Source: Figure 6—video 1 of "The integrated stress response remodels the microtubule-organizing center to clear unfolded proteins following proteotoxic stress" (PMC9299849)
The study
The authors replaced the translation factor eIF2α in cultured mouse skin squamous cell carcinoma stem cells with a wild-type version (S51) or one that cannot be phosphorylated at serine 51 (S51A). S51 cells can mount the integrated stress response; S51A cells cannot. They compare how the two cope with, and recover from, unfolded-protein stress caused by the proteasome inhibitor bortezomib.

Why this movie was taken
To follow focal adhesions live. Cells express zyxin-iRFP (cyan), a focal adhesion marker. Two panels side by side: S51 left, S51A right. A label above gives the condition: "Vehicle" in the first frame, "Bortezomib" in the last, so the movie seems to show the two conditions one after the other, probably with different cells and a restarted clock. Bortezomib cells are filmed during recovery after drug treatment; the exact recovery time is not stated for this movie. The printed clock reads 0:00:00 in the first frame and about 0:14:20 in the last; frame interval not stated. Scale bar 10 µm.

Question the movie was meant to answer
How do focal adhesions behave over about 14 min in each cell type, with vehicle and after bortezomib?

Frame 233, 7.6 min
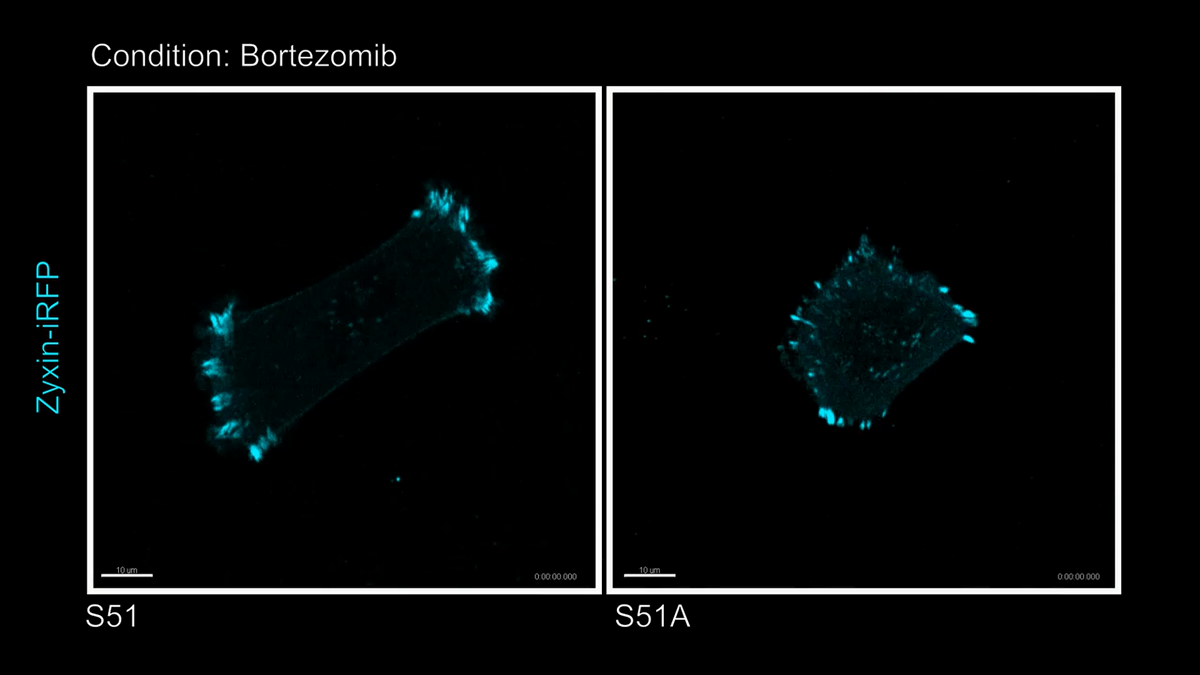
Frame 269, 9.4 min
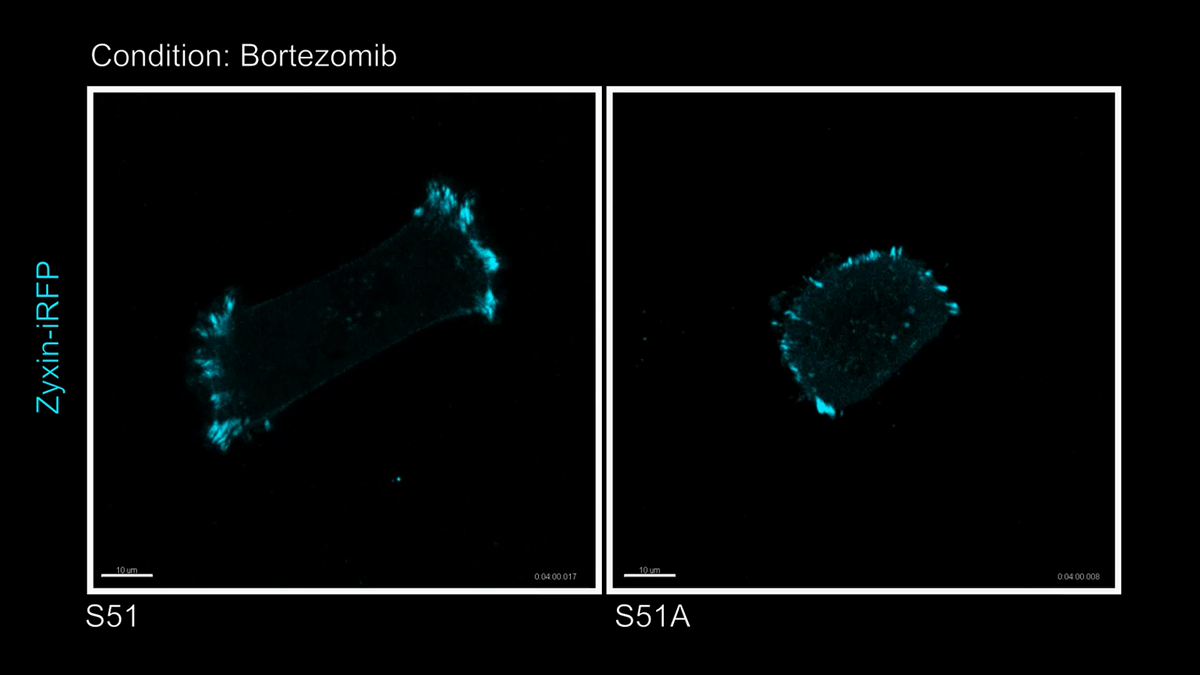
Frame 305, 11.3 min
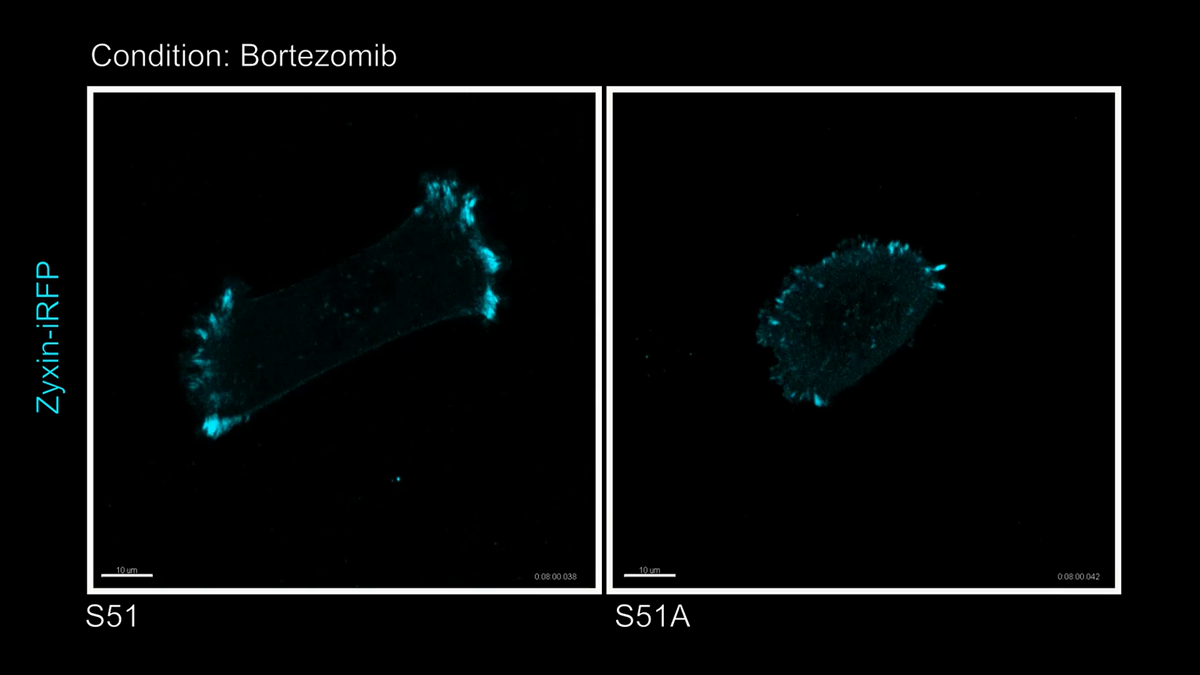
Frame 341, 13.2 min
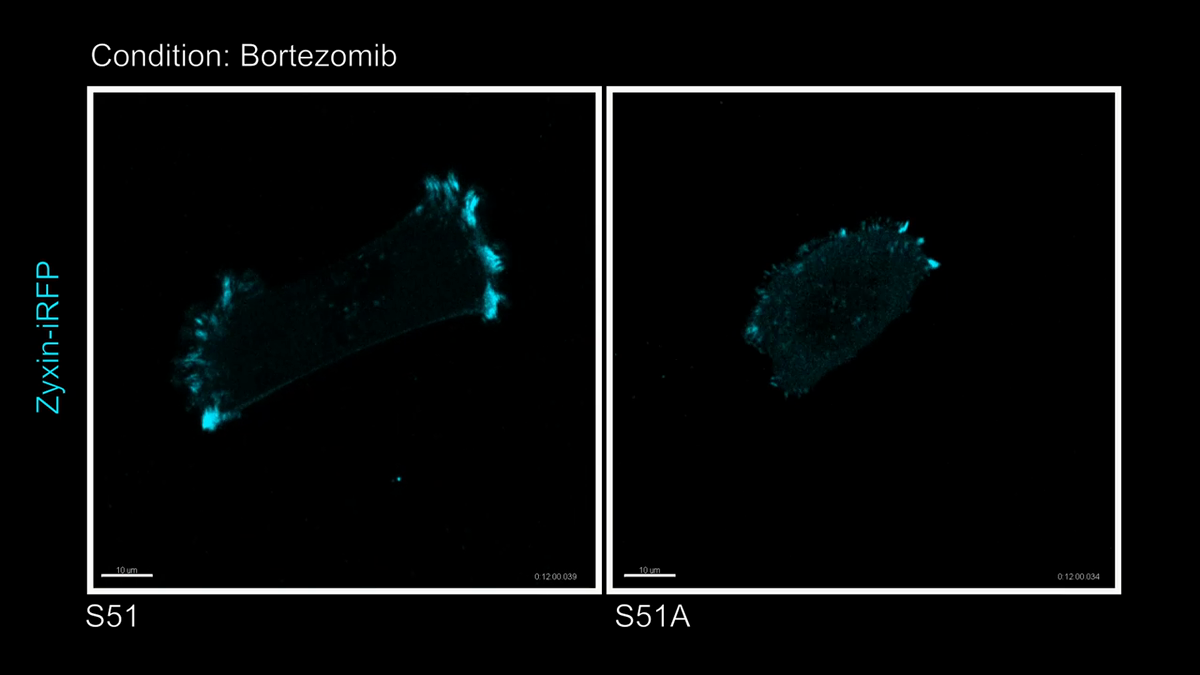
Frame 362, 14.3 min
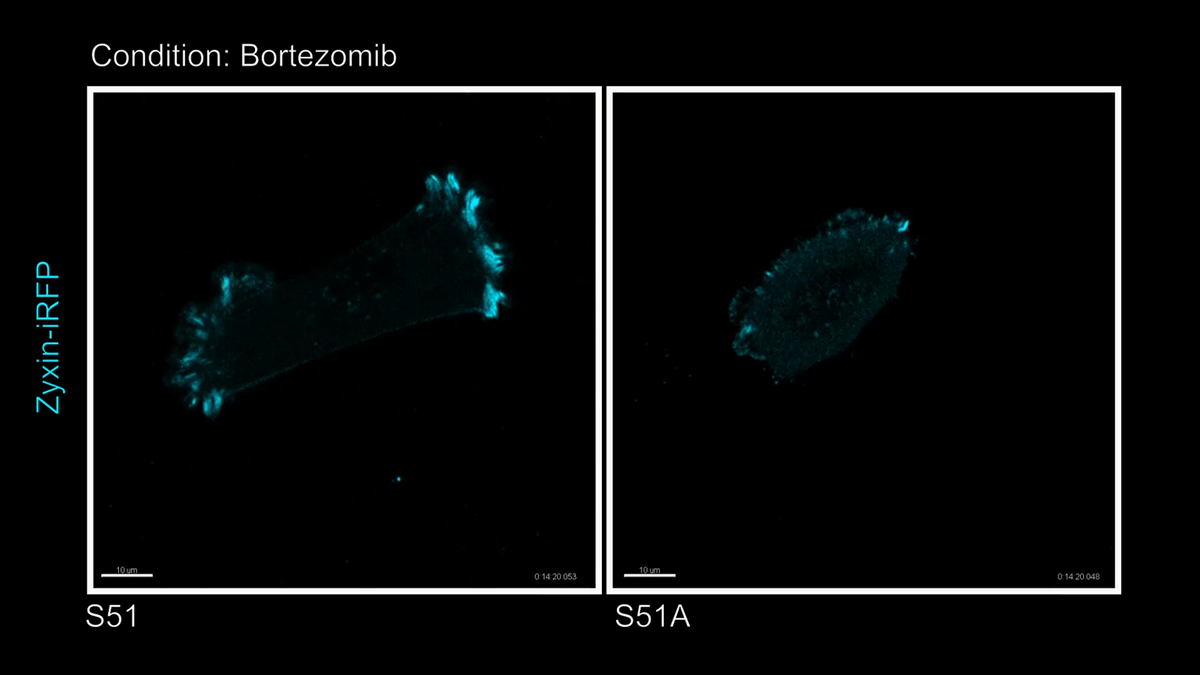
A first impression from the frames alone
The stressed S51A cell may be switching to a low-adhesion, gliding-like mode instead of only losing grip. Seen: the cell starts many-cornered with anchors around most of its edge. It ends as a compact oval with a convex flank rimmed by small adhesions and a nearly straight, almost adhesion-free opposite edge. It moves toward the convex flank. The earlier notes measured about a two-thirds loss of adhesion area and a centre shift of about 13 µm, the largest of the four cells. Known: migration speed often depends on adhesion strength in a biphasic way, and fast gliding cells such as keratocytes have a convex front and weak, small adhesions. Inference: failure to keep strong anchors may move this cell into a faster, weakly anchored regime, while collective wound closure, which needs sustained traction, still fails. Passive recoil as anchors snap is the main alternative, but the late advance of a lobed, newly anchored front argues against pure recoil.

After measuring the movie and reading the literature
The gliding cell is probably the normal one
One stressed cell in the movie lets go of many anchors and crawls away under the label of the stress-response mutant, but the paper's own figure shows the same cell labelled as normal, so this is most likely ordinary crawling and not a new mutant behaviour.

The decisive genotype test cannot be run here: there are no raw files, and the movie and the figure disagree. The population test on sparse cells also cannot be run. What can be said is as follows.

One cell, the right-hand bortezomib cell, does what the first reader described. Its centre travels 12 um in 14 min, nearly straight, the most of the four cells. Its adhesion area falls 55% with little change in cell-body signal. Edge adhesions stay almost still while the cell passes over them, so this is crawling, not stage drift. The front advances in four of four quarters without jumps, so recoil is at most a contribution. The bare rear was already poor in adhesions at the start. A steady front with a retracting back is the known form of a migrating keratinocyte.

The genotype is the problem. Figure 6B shows both bortezomib cells of this movie, recognised by eye, with labels reversed: the crawling cell is S51 and the elongated one S51A. The text and bar graph follow the figure: ISR-null cells keep large stable adhesions, control cells disassemble them. By my moving-cluster count, 3 of 5 large clusters last in the elongated cell and 0 of 3 in the crawling cell.

Several measurements are weaker or go the other way. At a higher size threshold the count is 1 of 2 against 0 of 2. Long adhesion tracks are equal at two each, and early adhesion survival is equal. The elongated cell is not fully immobile, shifting 4.8 um.

In the scratch movies, stressed S51A cells move less than stressed S51 cells, 1.33 against 5.43 px per six frames, one clip each. This counts against a fast S51A mode, but the cells are crowded, and S51A cells are slower without drug too (2.45 against 5.63).

I therefore put a label swap in the movie at about 88%. Under it, the behaviour is what the paper reports for normal cells; the paper also finds adhesion genes among those translated less under the ISR. The low-adhesion gliding idea is not supported even for this cell as a speed gain: its front slows from 0.88 to 0.39 um/min, and in fish keratocytes low adhesion gives slow, round cells. Figure and movie bars differ about twofold, so speeds in micrometres are provisional. Cause and force are untested. The practical result is a warning not to use this movie's bortezomib labels without checking Figure 6B.

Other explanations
Label rivals (share the remaining 12%):
1. Movie label right, ordinary but unrepresentative S51A crawler, about 9%. For: 1 cell; 3-5 cells per condition in the paper. Against: figure, text and graph agree on the other label.
2. Movie label right, S51A switched to low-adhesion gliding, about 3%. For: 55% adhesion loss with persistent travel in 1 cell. Against: the same label evidence, and slow S51A cells in the scratch clip, although those are crowded.

Process rivals, whatever the label:
3. Passive recoil as the main cause, about 7%. For: the rear outruns the front in the second half and area shrinks 14%. Against: front advances in 4 of 4 quarters, 394 um2 gained, no jumps.
4. Falling adhesion makes this cell faster (biphasic relation), about 8%. For: centroid speed rises while adhesion area falls. Against: front speed falls from 0.88 to 0.39 um/min; low-adhesion fish keratocytes are slow and round; one cell cannot separate this from time.
5. Stage drift, under 3%. Against: stationary adhesions. Faint specks do move the other way and are unexplained, perhaps an unlabelled neighbour.
6. Bleaching or focus loss causing the adhesion fall, about 5%. Against: cell-body signal nearly constant and bright anchors still visible late. No z information is available.

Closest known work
Nearest: PMC9299849 (the source, opened). Same cell under the opposite genotype label; adhesion disassembly and dynamics reported. Left over: a displacement measurement in one cell and the label conflict.
PMC10881163 (opened in part): normal human keratinocytes keep a persistent protruding front and a persistent retracting back, with turnover of flanking adhesions. Same geometry; no stress, no ISR.
PMC3086868 (opened in part): fish keratocyte speed is biphasic in adhesion strength; low-adhesion cells are small, round and slow. Same idea as the gliding hypothesis, but adhesion is set by the substrate and the low-adhesion outcome is the opposite of faster gliding.
PMC5476826 (opened in part): ACF7-defective mouse keratinocytes disassemble zyxin adhesions more slowly and migrate less well. Same logic as the source; no ISR.
PMC5092051 (search abstract only): ubiquitin ligase control of front adhesions in migrating epithelial cells.

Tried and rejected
- Pixel survival of first-frame adhesions does not separate the bortezomib cells early (0.22 versus 0.24); later 0.08 and 0.07 versus 0.00.
- Adhesion tracks of at least 10 min: 2 versus 2; whole-clip: 1 in the elongated cell, 0 in the crawling cell. Weak separation.
- A stricter fixed-position rule found no stable cluster in either bortezomib cell; the moving rule is threshold-dependent.
- Background specks as drift marks: few and moving; replaced by adhesion tracks.
- First segmentation failed on panel bounds; redone.
- Nearest-neighbour scratch tracking risks wrong links in crowded cells; repeated by optical flow with a synthetic-shift control, same ordering. The flow reading in fast clips may be low because frame correlation falls to 0.44-0.49.
- Searches found no ISR-dependent gliding paper; this is limited to titles and abstracts.

